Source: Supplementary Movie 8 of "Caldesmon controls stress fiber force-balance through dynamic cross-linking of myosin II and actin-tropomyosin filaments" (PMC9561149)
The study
The authors work with U2OS human osteosarcoma cells. Stress fibers are contractile bundles of actin and myosin II filaments; transverse arcs are one type, assembled near the cell edge. Caldesmon is a protein that binds both actin and myosin II. The authors compare wild-type cells with CRISPR Caldesmon knockout cells to test what Caldesmon does in these bundles.

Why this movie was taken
It is the wild-type example, to be compared with knockout movies. The cell expresses GFP-NM-IIA (non-muscle myosin IIA, green) and, according to the main text, RFP-actin (taken to be the red channel; the movie's own legend names only the GFP-myosin). Yellow is where the two overlap. It is one zoomed-in view of part of a cell on fibronectin-coated glass, plated 2 h before imaging. Zeiss LSM 880 Airyscan confocal, one frame every 10 s for 30 min (180 frames). Scale bar 5 µm; no clock is printed.

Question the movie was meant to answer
How is myosin IIA distributed along the actin bundles in a wild-type cell, and how do the myosin and the bundles move over time?

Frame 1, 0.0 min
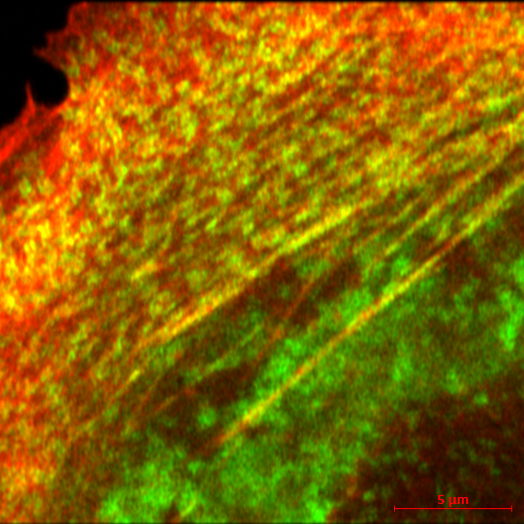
This U2OS cell is building a contractile cytoskeleton behind its edge. From other work, lamellipodial actin assembles at the margin while myosin IIA polymerizes into bipolar filaments about 0.3 µm long just behind it. These filaments pull on antiparallel actin, cluster into stacks and help gather loose filaments into transverse arcs, which travel inward with retrograde flow and fuse into thicker bundles. Caldesmon, which binds both actin and myosin II, is present but unlabelled here, so this wild-type cell sets the baseline for myosin spacing and bundle movement against which the knockout will be judged.

The edge-to-centre gradient is already laid out. The outermost rim and a small spike hold actin with little myosin IIA, as expected where protrusion is driven by polymerization. Within a micron or two, myosin IIA appears as dense short puncta throughout an actin-rich lamella, probably single filaments and small stacks in a mesh that is only partly aligned. Deeper in, actin and myosin IIA coincide in thin parallel strands and a few long, straight bundles, presumably mature arcs. Beyond them, actin is sparse and myosin IIA forms diffuse patches, perhaps a soluble or cortical pool in the thicker cell body. Flow and contraction cannot be judged from one frame.

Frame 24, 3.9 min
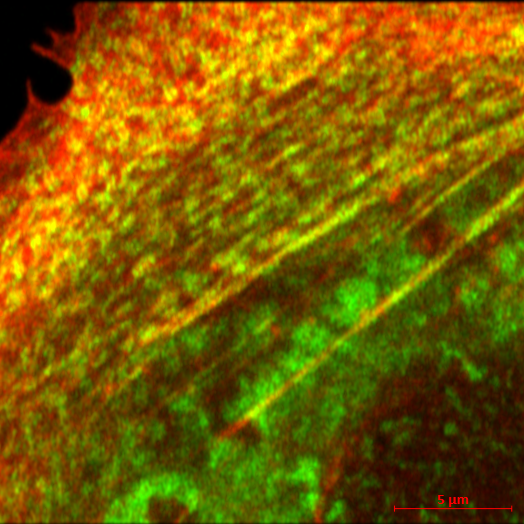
The cell draws its lamella slowly inward while its two most mature bundles hold their course. Both long actin–myosin IIA bundles stay within a few tenths of a micron of their starting paths, so they are probably anchored or tension-balanced; calling both arcs was premature. The inner bundle is not inert: beyond about 9 µm from its visible end, its myosin IIA bands slide roughly 0.5 µm away from that end while bands near it barely move, so the bundle is stretching from a held end. The bundle nearer the edge becomes more continuous toward one end, probably by taking in aligned neighbours, and several faint strands between the two bundles fade or shorten.

In the lamella, myosin IIA puncta keep their pattern well enough to be followed and creep inward by only about 0.1 µm, far slower than a freely flowing arc. Part of the edge withdraws by under a micron and leaves thin actin spikes, probably retraction fibres. Deeper in, the myosin-poor central region spreads about 2 µm toward the inner bundle, and nearby myosin IIA patches reshape within minutes into clumps and a ring, so this pool is more mobile than the bundles.

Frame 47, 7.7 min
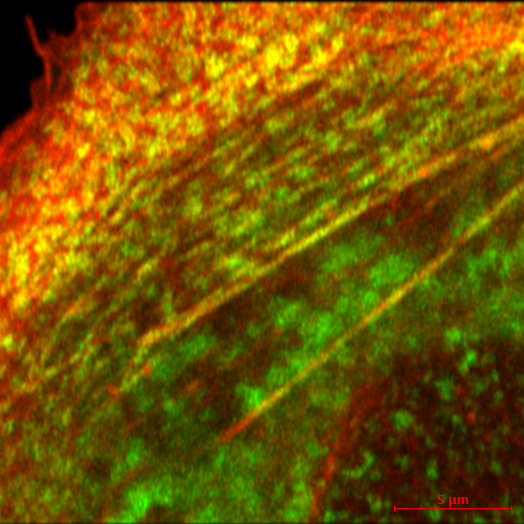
The inner bundle behaves like an anchored stress fibre rather than a travelling arc. Its visible end stays put, and its last micron or so is actin-rich but myosin IIA-poor. Stress fibres elsewhere often look like this where they join a focal adhesion, so an unlabelled adhesion probably holds this end. Farther along, the outward slide of its myosin IIA bands slows and stops at about 6 min, so the stretching phase has ended. The outer bundle shifts by no more than about 0.3 µm, while the side strand behind it fades, first losing its clear myosin IIA signal; disassembly or fusion with the outer bundle would fit.

The lamella now flows faster: myosin IIA puncta and actin together move inward by nearly 0.3 µm, about 0.07 µm/min, toward bundles that do not move with them. Thin parallel actin–myosin IIA strands become more distinct along the inner border of the dense mesh, consistent with new arcs condensing there. The edge reverses its earlier withdrawal: an actin-rich, myosin-poor sheet fills the bay between the spikes, advancing about a micron, probably by polymerization. Deeper myosin IIA keeps rearranging, and its ring breaks up, but its brightness fluctuates too much to show net loss.

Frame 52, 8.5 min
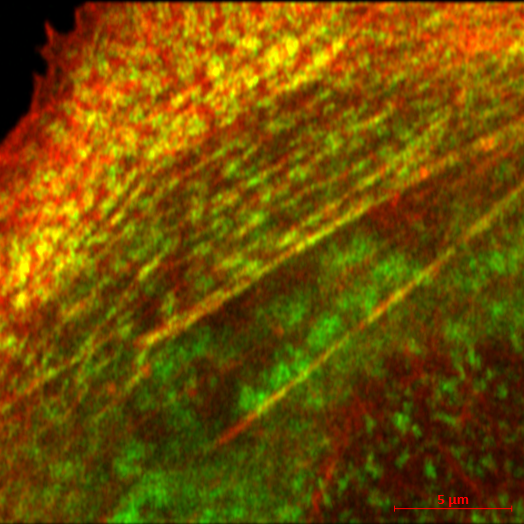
The anchored bundles stay put for these 50 seconds while the cell edge remodels. The inner stress fibre keeps not only its end but its internal layout: an actin-rich stretch partway along stays in place, with no obvious sliding toward the end. That fits a fibre under balanced tension, though myosin IIA could still exchange within it. The brightest myosin IIA clusters in the lamella move inward by less than a tenth of a micron, in keeping with the slow flow of about 0.07 µm/min over the preceding minutes; this lamella is flowing, but well below the roughly 0.25 µm/min at which unloaded dorsal stress fibres elongate from adhesions in U2OS cells (PMC4714978).

At the margin, the long actin spike swings inward and collapses to a short stub, mostly within the first 20 seconds, and the adjacent edge withdraws by roughly half a micron. Local loss of attachment or brief actin disassembly could explain this.

The sudden dimming of deeper myosin IIA, with sharper lamellar strands and fine actin in the dark central region, spans only the last ten seconds and is probably a small focus shift rather than disassembly.

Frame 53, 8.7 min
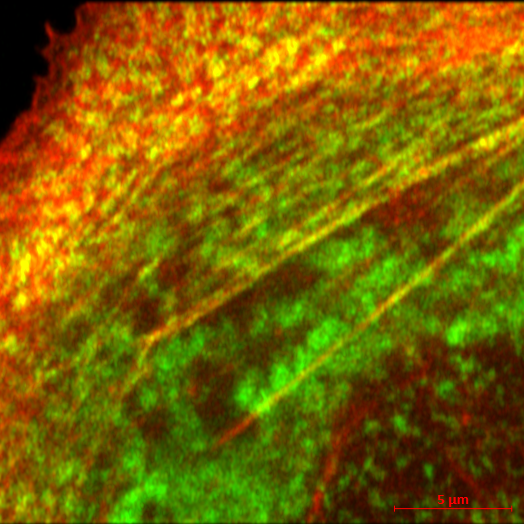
The bundle network holds still over these ten seconds, and the deep myosin IIA pool proves not to have been lost. Its patches flanking the inner stress fibre reappear at once and in much the same places, while the fine lamellar strands blur. Filaments could hardly disassemble and rebuild in the same pattern this fast, so a focus shift and its reversal explain both changes. This supports the earlier reading and suggests that much of this pool lies slightly above the basal strands.

The inner fibre keeps its course and its actin-rich, myosin-poor end, as an adhesion-anchored fibre should. Its more even myosin IIA signal farther along could come from the same focal change, so it is not evidence of recruitment.

The myosin-poor central region now has a sharper border with an actin strand alongside, perhaps marking the nucleus, though no nuclear label confirms this. The cell margin barely moves, so the recent withdrawal has paused.

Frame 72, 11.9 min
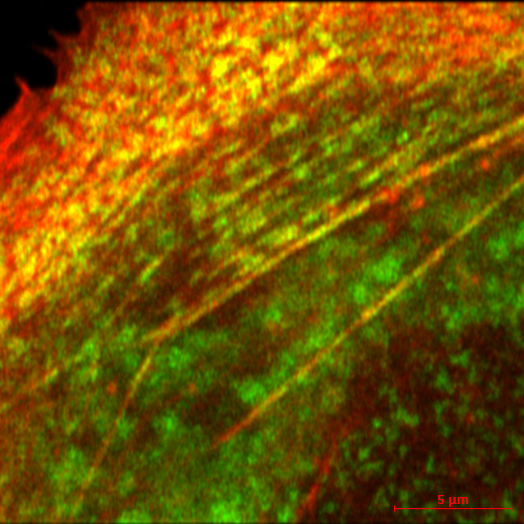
The cell edge switches back to protrusion, and its inner stress fibre begins to shorten. The fibre's end stays fixed, but myosin IIA bands about 12 µm along it slide back toward that end by roughly 0.3 µm, reversing their earlier stretch, as expected if myosin now wins against the far end's pull. Meanwhile the lamella keeps creeping inward at about 0.05 µm/min.

Beside the bay in the margin, an actin-bright, myosin IIA-poor band appears abruptly between 10.9 and 11.4 min, then broadens into a sheet roughly a micron ahead of the old edge, with a spike at its corner. This suggests a burst of polymerization. The neighbouring bay deepens by under a micron, so protrusion is locally controlled.

A thin strand running from the outer bundle's kinked end becomes longer and straighter over about two minutes, while the kink barely moves. Probably the bundle is joining a second fibre at an adhesion or force-bearing node, though a focus change could help reveal it.

Small actin-rich, myosin-poor foci beside the outer bundle brighten in place; at least one site was already faintly marked by about 3 min. Their identity is unknown. Deep myosin IIA dims mostly within 30 seconds as lamellar strands sharpen, so focus probably contributes and net disassembly cannot be inferred.

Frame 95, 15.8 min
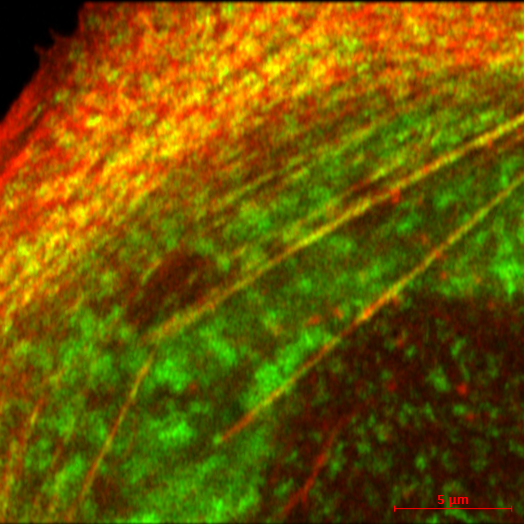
The inner fibre goes on contracting against its fixed end while the deeper cytoplasm moves past it. Myosin IIA bands about 12 µm along slide another 0.4 µm toward the end, close to 0.1 µm/min, and those near the end hardly move. A bright actin focus on the fibre and a row of foci just beside it light up from about 12 min and stay in place as the fibre slides by, so they are probably fixed to the membrane or substrate.

The myosin-poor central region expands toward the inner fibre by 1–2 µm until it borders much of it. An actin strand that lay along its border stays nearly fixed and now lies within its outline, so I was wrong to suggest that the strand marks the nuclear edge. More likely it is basal, with the nucleus or another myosin-excluding body sliding or flattening above it; the scattered myosin IIA puncta there would then belong to the cortex underneath. On the fibre's other side, an elongated myosin IIA patch persists from about 12.6 min without displacing the fibre.

At the margin, the actin-rich sheet fills the notched bay by about 13.7 min, then partly pulls back, for a net advance of around a micron. By 15.8 min a small myosin IIA cluster stands at the sheet's base, so myosin is assembling behind the new edge. New actin strands with some myosin IIA also appear beyond the kinked fibre.

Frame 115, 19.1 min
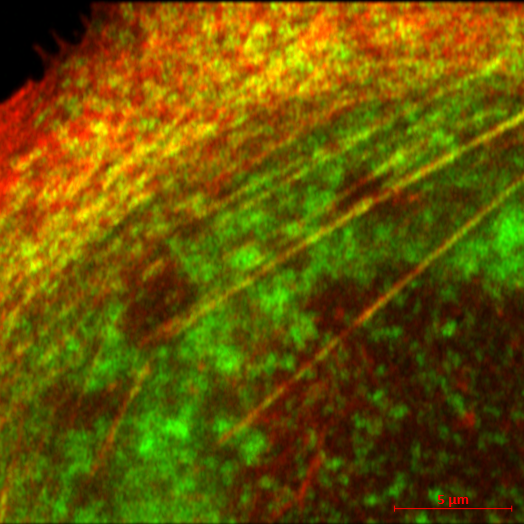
The myosin-excluding body keeps sliding or spreading through the deeper cytoplasm, and now crosses the inner stress fibre instead of stopping at it. From about 17.4 min its border passes the middle of the fibre, reaching roughly 2 µm beyond it by 19.1 min, yet the fibre neither bends nor moves its end. That strongly supports a fibre anchored beneath the body, which may be the nucleus. The fibre also keeps shortening during the crossing, with distant myosin IIA bands sliding another 0.3 µm toward the fixed end. The neighbouring myosin IIA patch separates from the fibre, shifts ahead of the body's border and breaks into clumps, so it was probably displaced cytoplasmic or upper-cortical myosin, not myosin bound to the fibre.

The outer bundle's end stays actin-rich and myosin IIA-poor, consistent with an adhesion, while the kinked fibre loses its far end and a gap opens between it and the outer bundle; partial disassembly fits better than focus alone, since nearby strands stay clear. The lamellar mesh and its myosin IIA puncta creep inward by 0.1–0.2 µm. The actin foci beside the inner fibre dim in place. An actin-rich stretch of margin advances by under a micron, while the neighbouring edge draws back between short spikes, so protrusion remains local.

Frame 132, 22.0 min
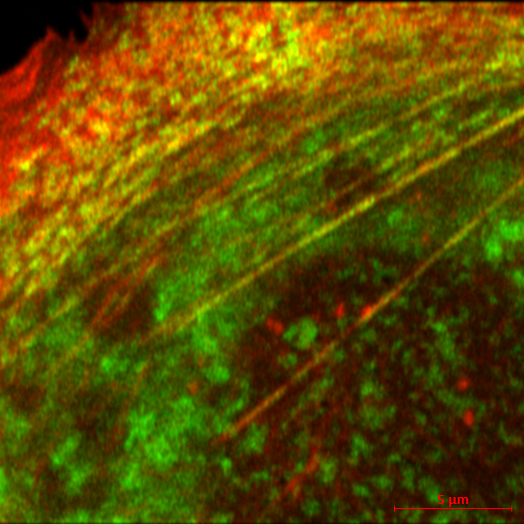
The cell renews its protrusion while inward flow of the lamella almost pauses. An actin-rich, myosin IIA-poor sheet spreads 1–2 µm into the bay in two steps, one from about 19.1 to 20 min and another after about 21 min, engulfing some of the short spikes, as expected if polymerization outpaces myosin assembly. The mesh behind it moves inward by less than 0.1 µm.

Deeper in, the myosin-excluding body advances another 1–2 µm toward the outer bundle while the inner fibre stays straight with its end fixed, strengthening the case that the fibre lies beneath it. From about 20 min, compact actin foci lacking clear myosin IIA brighten again at the same places, on and beside the fibre, where they shone between about 12 and 16 min. Such fixed, recurrent sites argue against single short-lived endocytic events and fit adhesion-linked or clathrin-plaque actin better; in other cells, plaques associate with actin and adhesion machinery (PMC5511353). No marker here distinguishes these.

The small myosin-poor gap by the outer bundle's end shifts edgeward, and parallel actin-rich strands with patchy myosin IIA now cross it. These may be newly aligned arcs or basal strands uncovered as the cytoplasm above moves. Meanwhile the kinked fibre keeps fading over minutes, which favours gradual disassembly, although the lamellar strands' sharpening may be partly focal.

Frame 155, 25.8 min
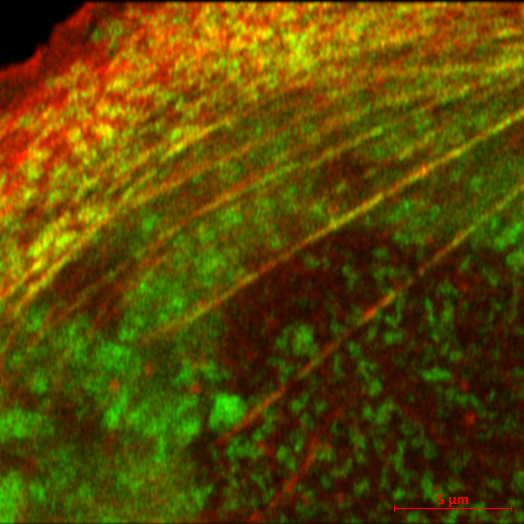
Arcs in the lamella travel inward toward the long bundles, which do not travel with them. One long curved actin strand moves about 0.5 µm inward, near 0.14 µm/min, and a second behind it moves nearly as far. The first closes on a position where an older strand had just faded, so this looks more like arcs being replaced from the edge side than like neighbours clearly fusing, although fusion of faint strands cannot be excluded. Myosin IIA lines these strands in short rows and moves with the mesh. Neither long bundle is displaced by more than a few tenths of a micron, so tension or adhesion holds them while the network flows up behind.

The kinked fibre becomes undetectable by about 25 min, strengthening the case for disassembly, though myosin IIA patches now overlie its path. The myosin-excluding body advances about another micron and reaches the outer bundle without bending it. Beside the inner fibre's fixed end, a compact myosin IIA clump appears near 23.3 min and brightens in place, perhaps as cortical myosin gathers.

Most actin foci near the body's border fade within minutes, as they did after their earlier bright spell, while the one on the fibre lasts longer. At the margin, protrusion fluctuates before the actin-rich sheet fills the gaps between spikes.

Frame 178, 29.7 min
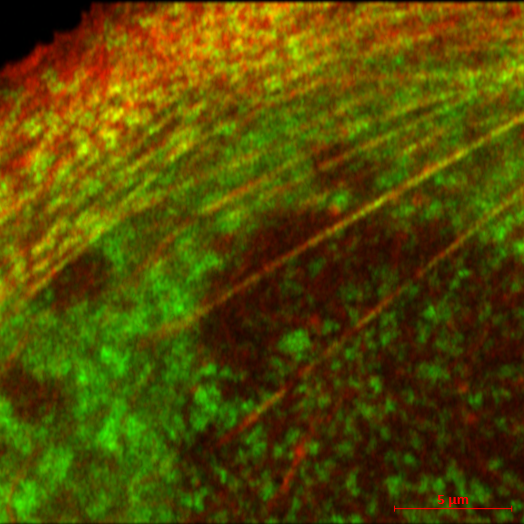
The lamella's arcs keep moving inward as the deep cytoplasm flows over the stationary bundles. Several parallel actin–myosin IIA strands between the mesh and the outer bundle advance by roughly 0.2–0.5 µm, among the fastest inward movement so far, while the bundle ahead shifts at most a few tenths of a micron. The strands' myosin IIA rows become harder to pick out as overlying myosin haze increases, but their actin remains traceable, so this is not clear evidence of arcs splitting.

The myosin-excluding body, which had reached the outer bundle, now crosses it, extending 1–2 µm beyond by 29.7 min. The bundle stays straight, so it probably lies beneath the body, like the inner fibre. The inner fibre keeps its end but has grown thin and faint, losing actin and myosin IIA signal faster than the outer bundle nearby, which suggests it is being dismantled or unloaded. A separate myosin-poor patch in the neighbouring pool drifts 2–3 µm away from the body, consistent with cytoplasm being displaced ahead of it.

The compact myosin IIA clump by the inner fibre's fixed end loosens from about 27.2 min into a ragged cluster, so that gathering was transient, unlike the bundle-bound myosin. The margin shows no clear net advance.

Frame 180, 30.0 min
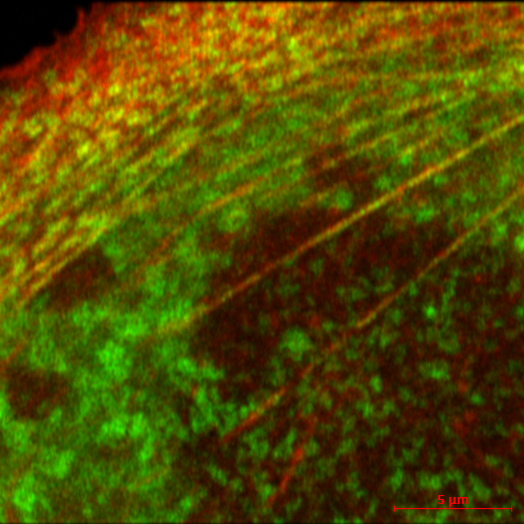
The cell ends the movie with its long bundles still holding against a deeper cytoplasm that changes within seconds. Over these 20 seconds both bundles and the inner fibre's actin-rich, myosin IIA-poor end stay in place, while myosin IIA patches in the neighbouring pool reshape and the ragged cluster near that end loosens further. Such fast turnover suggests weakly crosslinked or out-of-plane myosin, in contrast to myosin held on bundles under tension. The myosin-excluding body shows no clear further advance, and the lamellar arcs no visible flow, as expected for so short an interval.

Across this wild-type movie, myosin IIA is dense and evenly punctate in the lamella and forms irregular bands along the bundles. The lamella and its arcs move about 1.3 µm toward the cell centre, whereas the two long bundles barely shift sideways; the inner one instead stretches and then shortens along its length against a fixed end. This one view cannot show which features depend on Caldesmon.

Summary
From other work, myosin IIA filaments behind a cell's margin pull on antiparallel actin, aligning it into arcs and bundles that adhesions can hold. This cell shows the layout throughout: an actin-rich, myosin-poor edge, a lamella dense with myosin puncta, then parallel strands and two long bundles. The lamella and its strands creep inward by about 1.3 µm in 30 min (roughly 0.05 µm/min, with individual arcs reaching about 0.14 µm/min after 22 min), while both bundles stay within a few tenths of a micron of their paths, probably adhesion-anchored. A kinked fibre joining the outer one lengthens by 11.9 min, separates and shortens by 19.1 min and is undetectable by about 25 min.

Protrusion is local and reversible: the edge withdraws by 8.5 min, then actin-rich sheets spread around 11.4 and 19–22 min. One stretch ends about 2 µm ahead, while a neighbour ends slightly back. Deeper in, a myosin-excluding body, possibly the nucleus, advances from the start, crosses the inner fibre from 17.4 min and the outer bundle by 29.7 min, bending neither.

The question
The movie answers much of it. Myosin IIA is dense and punctate in the lamella, forms rows along thin strands, and lies along the bundles except at their actin-rich ends. Overlying myosin haze made the bundles look more continuous than they are; where the body excludes that haze, the inner fibre carries irregular bands, mostly about 0.6–0.9 µm apart and without a regular period, and several last many minutes. Myosin and actin move inward together in the lamella. On the inner fibre, distant bands slide about 0.5 µm away from the fixed end by 6 min, then back by about 1.3 µm until 22 min, while bands near the end barely move. Whether converging strands fuse is unresolved: the clearest traveller reached a site where an older strand had already faded. In two knockout movies from the same study, lamellar myosin is patchier at the micron scale (relative variation about 0.15–0.19, against 0.11–0.14 here), but with so few cells this does not establish Caldesmon's role.

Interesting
1. The myosin-excluding body's border moves about 10 µm across straight, laterally fixed fibres (0.0–28 min). This could be a nucleus sliding or flattening as the cell spreads, mechanically uncoupled from basal fibres. I am confident of its movement, moderately of its position above them, and unsure of its identity. A DNA dye and z-stacks would test this.

2. The inner fibre stretches, then shortens by about a tenth of its followed length against a fixed end, and later thins. The near-stationary end fits the very slow elongation of tensed ventral fibres elsewhere, about 0.02 µm/min (PMC4714978). By 30.0 min parts of it have lost over half of their actin and myosin signal above background, while the outer bundle in the same view keeps most of its own, so bleaching alone is unlikely. Confidence is high for the sliding and moderate for real loss; local focus could contribute. Paxillin labelling, TIRF and laser cutting to measure recoil would help.

3. Compact actin foci lacking clear myosin brighten at fixed sites on and beside the inner fibre in two spells, about 12–16 and 20–25 min. They stay put as the fibre slides past, so they are probably membrane- or substrate-attached, such as clathrin plaques, adhesion-linked actin or podosome-like structures. I am confident of their recurrence, but not of their function. Clathrin, Arp2/3, paxillin and cortactin markers, with Arp2/3 inhibition, could distinguish these.

